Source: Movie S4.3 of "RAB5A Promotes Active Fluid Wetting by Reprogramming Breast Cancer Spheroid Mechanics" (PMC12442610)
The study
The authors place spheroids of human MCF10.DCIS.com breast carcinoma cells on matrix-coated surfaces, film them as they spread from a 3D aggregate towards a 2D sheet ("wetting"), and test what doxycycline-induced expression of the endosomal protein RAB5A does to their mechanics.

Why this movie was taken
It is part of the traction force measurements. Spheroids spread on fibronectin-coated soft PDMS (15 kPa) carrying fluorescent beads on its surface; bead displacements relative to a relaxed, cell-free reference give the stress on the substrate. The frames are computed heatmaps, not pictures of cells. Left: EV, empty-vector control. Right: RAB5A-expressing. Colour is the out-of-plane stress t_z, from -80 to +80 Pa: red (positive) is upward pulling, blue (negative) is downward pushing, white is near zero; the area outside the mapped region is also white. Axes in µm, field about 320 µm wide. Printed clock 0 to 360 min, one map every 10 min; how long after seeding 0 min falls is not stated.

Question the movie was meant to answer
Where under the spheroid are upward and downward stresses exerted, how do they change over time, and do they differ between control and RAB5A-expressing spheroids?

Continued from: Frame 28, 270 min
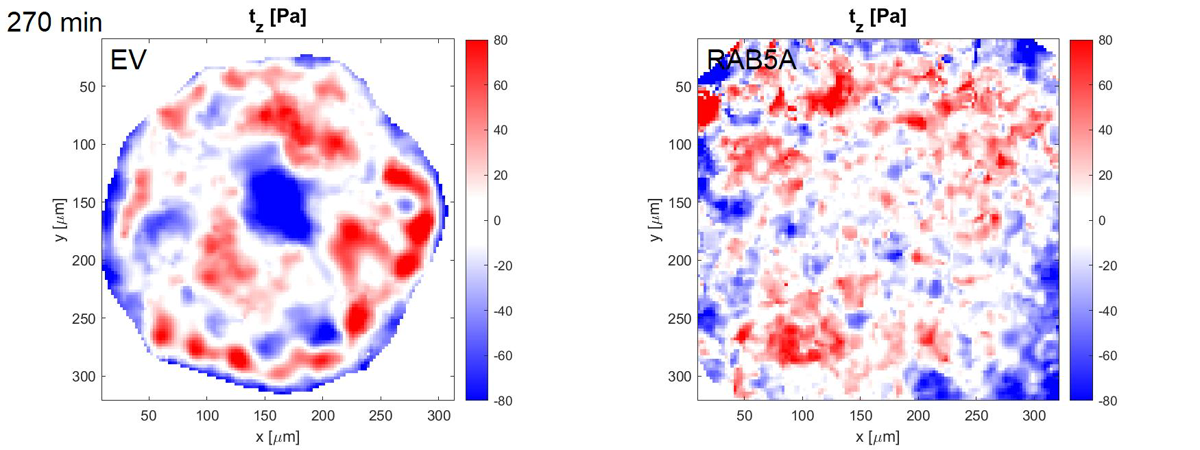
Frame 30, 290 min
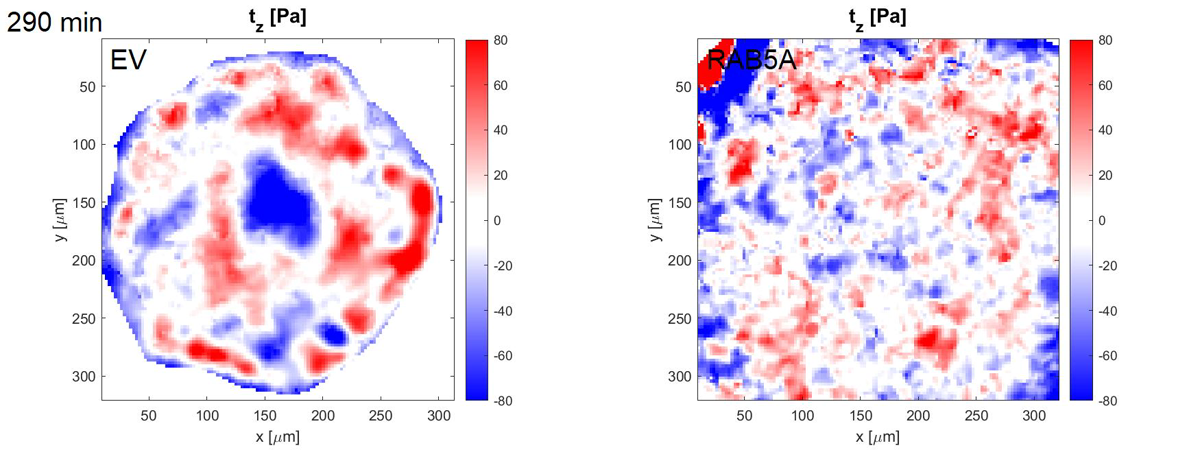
The RAB5A spheroid lets its loose pulling ring thin as its middle turns weakly downward: the ring's mean falls from about 9 to 5 Pa and the middle's from near zero to about -5 Pa. Vertical stress meanwhile intensifies at its leading corner. There the strong upward focus enlarges by 280 min, then shifts roughly 30 µm toward the corner by 290, and a band about 30 µm wide behind it presses at the scale limit. This reverses the earlier order of pushing outside pulling. Newly anchored cells may lever the substrate up ahead and down behind, but the map boundary could exaggerate both stresses. Elsewhere, the large pulling mass at one end fragments, while a band lengthens along the opposite flank and one nearby focus strengthens. Weak downward patches appear across the middle, without a core, consistent with small groups trading contractile load.

The control barely spreads and keeps its core at the scale limit. Edge cells join strong-flank foci into an arc, while the arc at one end opens a gap. The downward patch inside that gap persists, weakening my edge-rotation idea. A pulling strip beside the core lengthens, suggesting sustained anchorage well behind the edge.

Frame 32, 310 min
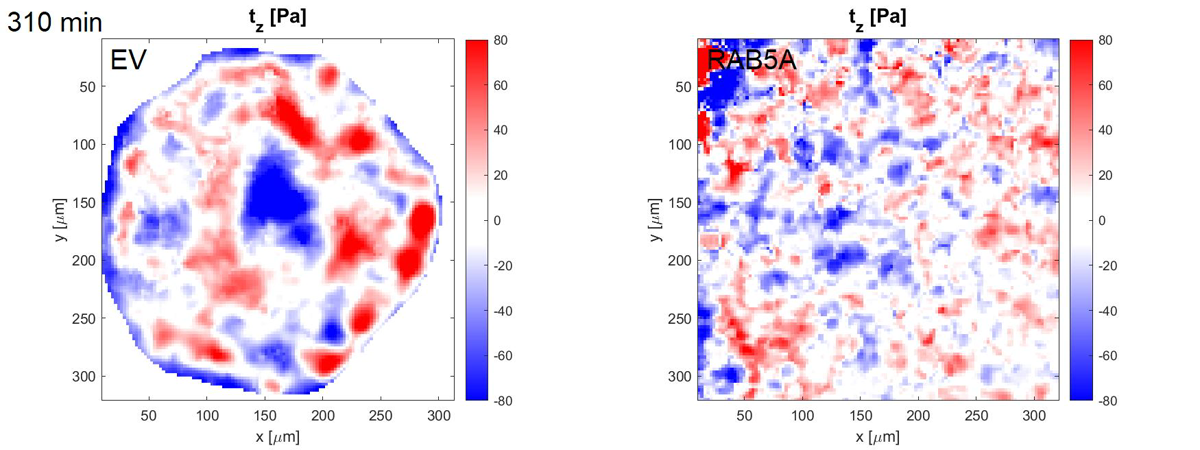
The RAB5A spheroid relaxes much of its peripheral loading while its interior presses down at more sites. Pulling at the leading corner first lengthens along the edge, then by 310 min the pulling and the band pressing behind it both shrink and break up, weakening my levering idea or making it short-lived. Pressing along the opposite side strengthens at 300 min and nearly vanishes by 310; margins beyond the map could explain both losses. Two patches near the middle stay downward for the full 20 min as others strengthen around them, perhaps where thicker cell groups push down. They remain separate, so no control-like core has formed.

The control keeps its core at the scale limit, while anchored cells beside it build a strong pulling focus by 300 min and hold it, further supporting lasting anchorage behind the edge. The strong-flank arc splits into two round foci, and another arc forms nearer one end. That end withdraws about 5 µm, then readvances beneath a renewed downward rim, so edge cells fluctuate around a stable central load.

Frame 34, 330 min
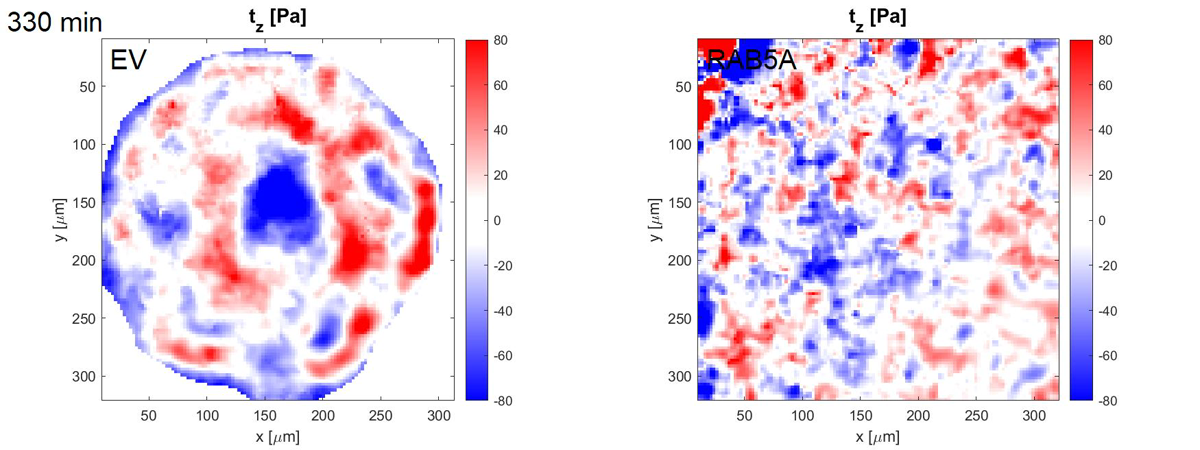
The control now holds its pressing core inside a more complete inner collar of pulling. Cells on one side of the core extend their durable focus into a band reaching the arc near one end, with patchier pulling opposite, so vertical load is increasingly balanced well behind the edge. The two round strong-flank foci merge by 320 min and remain an arc, and a crescent forms nearby. A downward patch strengthens inside each, renewing support for edge rotation, although thicker cell groups remain possible. Outer pressing swells at the strong flank and one end at 320 min, then weakens.

The RAB5A spheroid links separate pressing patches into an irregular, branching zone from the leading corner into its middle, while pulling broadens on the far side, then fragments. Cells may be sharing load regionally, but without cell-free substrate in view, a reference tilt could contribute. There is still no compact core. Corner stresses shrink, then rebound by 330 min, so the relaxation I described there was transient.

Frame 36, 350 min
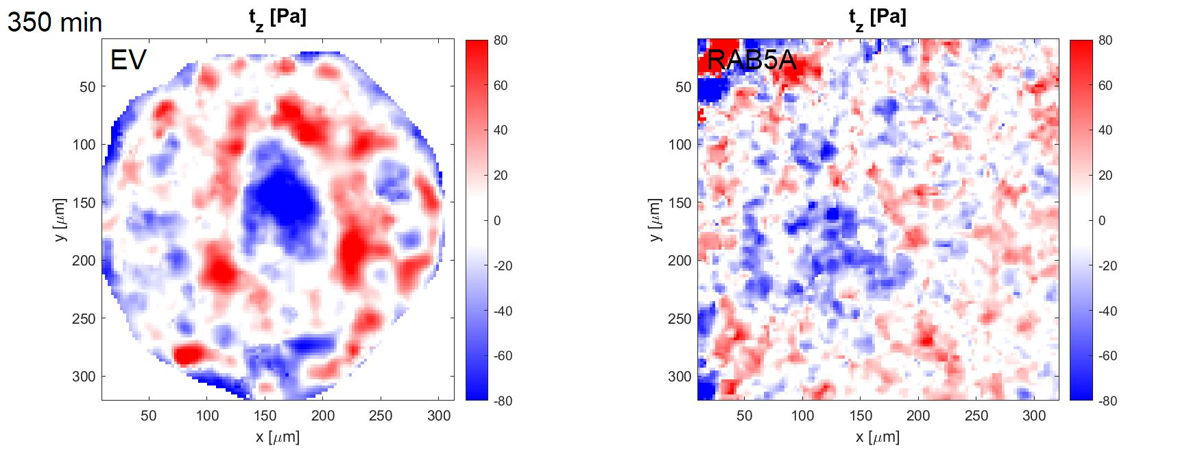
The RAB5A spheroid gathers its pressing into one region near its middle, the nearest it has come to the control's droplet-like balance. By 340 min the branch toward the leading corner breaks, and a patch roughly 90 µm across forms at about -20 Pa, with pulling along one flank and almost no net stress on the other. A simple reference tilt would not produce such a central dip, so residual thick cells could be pressing there. By 350 min the patch is looser and more porous and the flank pulling disappears, while weak pulling develops on the opposite side, so it is still not a compact core. Corner stresses swap sign between maps, suggesting that boundary error dominates there and undermining my levering and rebound readings.

The control keeps its core at the scale limit and extends it toward one end. Its collar is more continuous at 340 min, then concentrates into strong foci on both sides of the core by 350 min. Meanwhile the strong-flank arc shrinks and the nearby crescent fades. Edge cells are probably handing load to cells anchored farther inside, although the margin shows little lasting advance.

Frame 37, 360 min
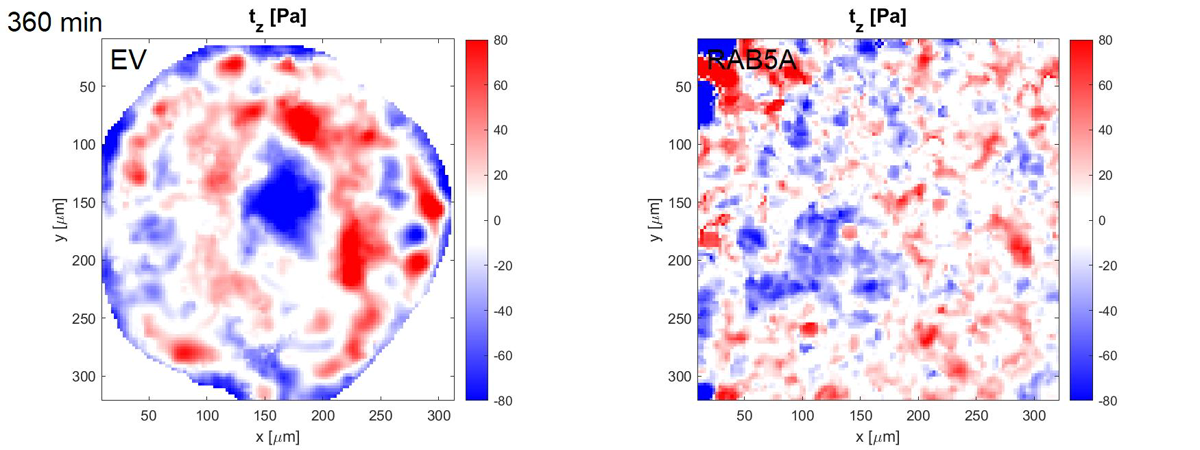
The control ends as it began, with a droplet-like balance: its central cells still press at the scale limit, in a slightly more compact core. The inner collar becomes lopsided. Cells on one side lengthen their focus into a strong band about 60 µm long, while the opposite focus fades. Edge foci on the strong flank intensify again, so the inward handover I suggested at 350 min was not sustained. The margin advances about 5 µm there and at one end, over a more continuous downward rim.

The RAB5A spheroid keeps its diffuse pressing region near the middle for another 10 min. It fills in but stays well below the control core's strength, with a separate compact patch beside it, perhaps residual thicker cells. Corner extremes persist at the unreliable map boundary. Over six hours, RAB5A cells spread further with shifting, dispersed vertical load, consistent with a more fluid, flatter aggregate, but this is one spheroid per condition, and much of the RAB5A edge is unseen.

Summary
A carcinoma spheroid wets fibronectin when cell-substrate grip and crawling outweigh cohesion and cortical tension. If it behaves as a droplet, edge tension lifts the soft substrate while the pressurised middle presses down.

The control kept this balance for all 360 min. Anchored edge cells pulled up in a broken, shifting ring inside a weaker downward rim, and a central core pressed at the -80 Pa limit. Its footprint roughly doubled in bouts, about a third of the gain coming before 100 min; one flank met the map limit from about 220 min. Pulling around the core built up gradually from about 140 min, and was lopsided by 360 min.

The RAB5A spheroid started nearly reversed, pulling inside and pressing at its margin. It spread by extending and withdrawing lobes, overtook the control by about 150 min, and nearly filled the map by 240 min, an at least threefold expansion. Interior pulling faded between 170 and 210 min, leaving a loose outer ring that lasted until about 300 min and then thinned. A diffuse pressing region formed near the middle from 340 min.

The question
Partly answered. The control pulls up near its margin and presses down in its centre and along a thin outer rim (0 to 360 min), while edge foci shift and pulling develops inward. The RAB5A spheroid differs throughout: interior pulling and peripheral pressing (0, 170 min), a loose pulling ring (210-300 min), then weak, patchy stress without a compact core (310, 360 min).

The difference between these two spheroids is clear, but its cause is not. There is one spheroid per condition, time since seeding is unknown, stresses saturate the scale, and the RAB5A edge increasingly leaves the map, where corner values look unreliable. These maps do not show cell height, but companion side views of other spheroids, on glass, support the link to shape: the control keeps a tall cap through 420 min, while RAB5A flattens to a thin sheet.

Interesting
1. The control's core persists near one place while the footprint doubles. Its size fluctuates about twofold, smallest near 90-110 min and largest near 210-230, yet ends close to where it began. A thick, slowly rearranging cap might sustain it, rather than simple droplet pressure. Confident of the persistence, unsure of the cause. Test: image height and cell movement in 3D during force mapping, then ablate the edge or inhibit myosin and see whether pressing falls.

2. Control cells develop pulling around the core, far behind the edge, rising from about 1 Pa on average at 130 min to over 20 Pa after 300. This could be a second contractile anchorage zone, or the substrate's upward response around a pressed core. Moderately sure of the pattern; it strengthens while the core does not grow overall, which mildly favours anchorage. Test: image paxillin and phosphorylated myosin there, and model the bead response to core pressure alone.

3. RAB5A pulling foci are smaller than the control's, and after about 160 min shorter-lived: about a third of their area persists to the next map, against two thirds. Faster adhesion turnover could explain this. In the companion paxillin movie the RAB5A pattern also changes faster, though cell movement contributes, and Rab5 promotes integrin trafficking and adhesion turnover elsewhere (PMC5045416). Moderate confidence in the pattern; noise in the weaker late maps could mimic part of it. Test: compare focus lifetimes with cell-free noise across many spheroids, and block endocytosis.

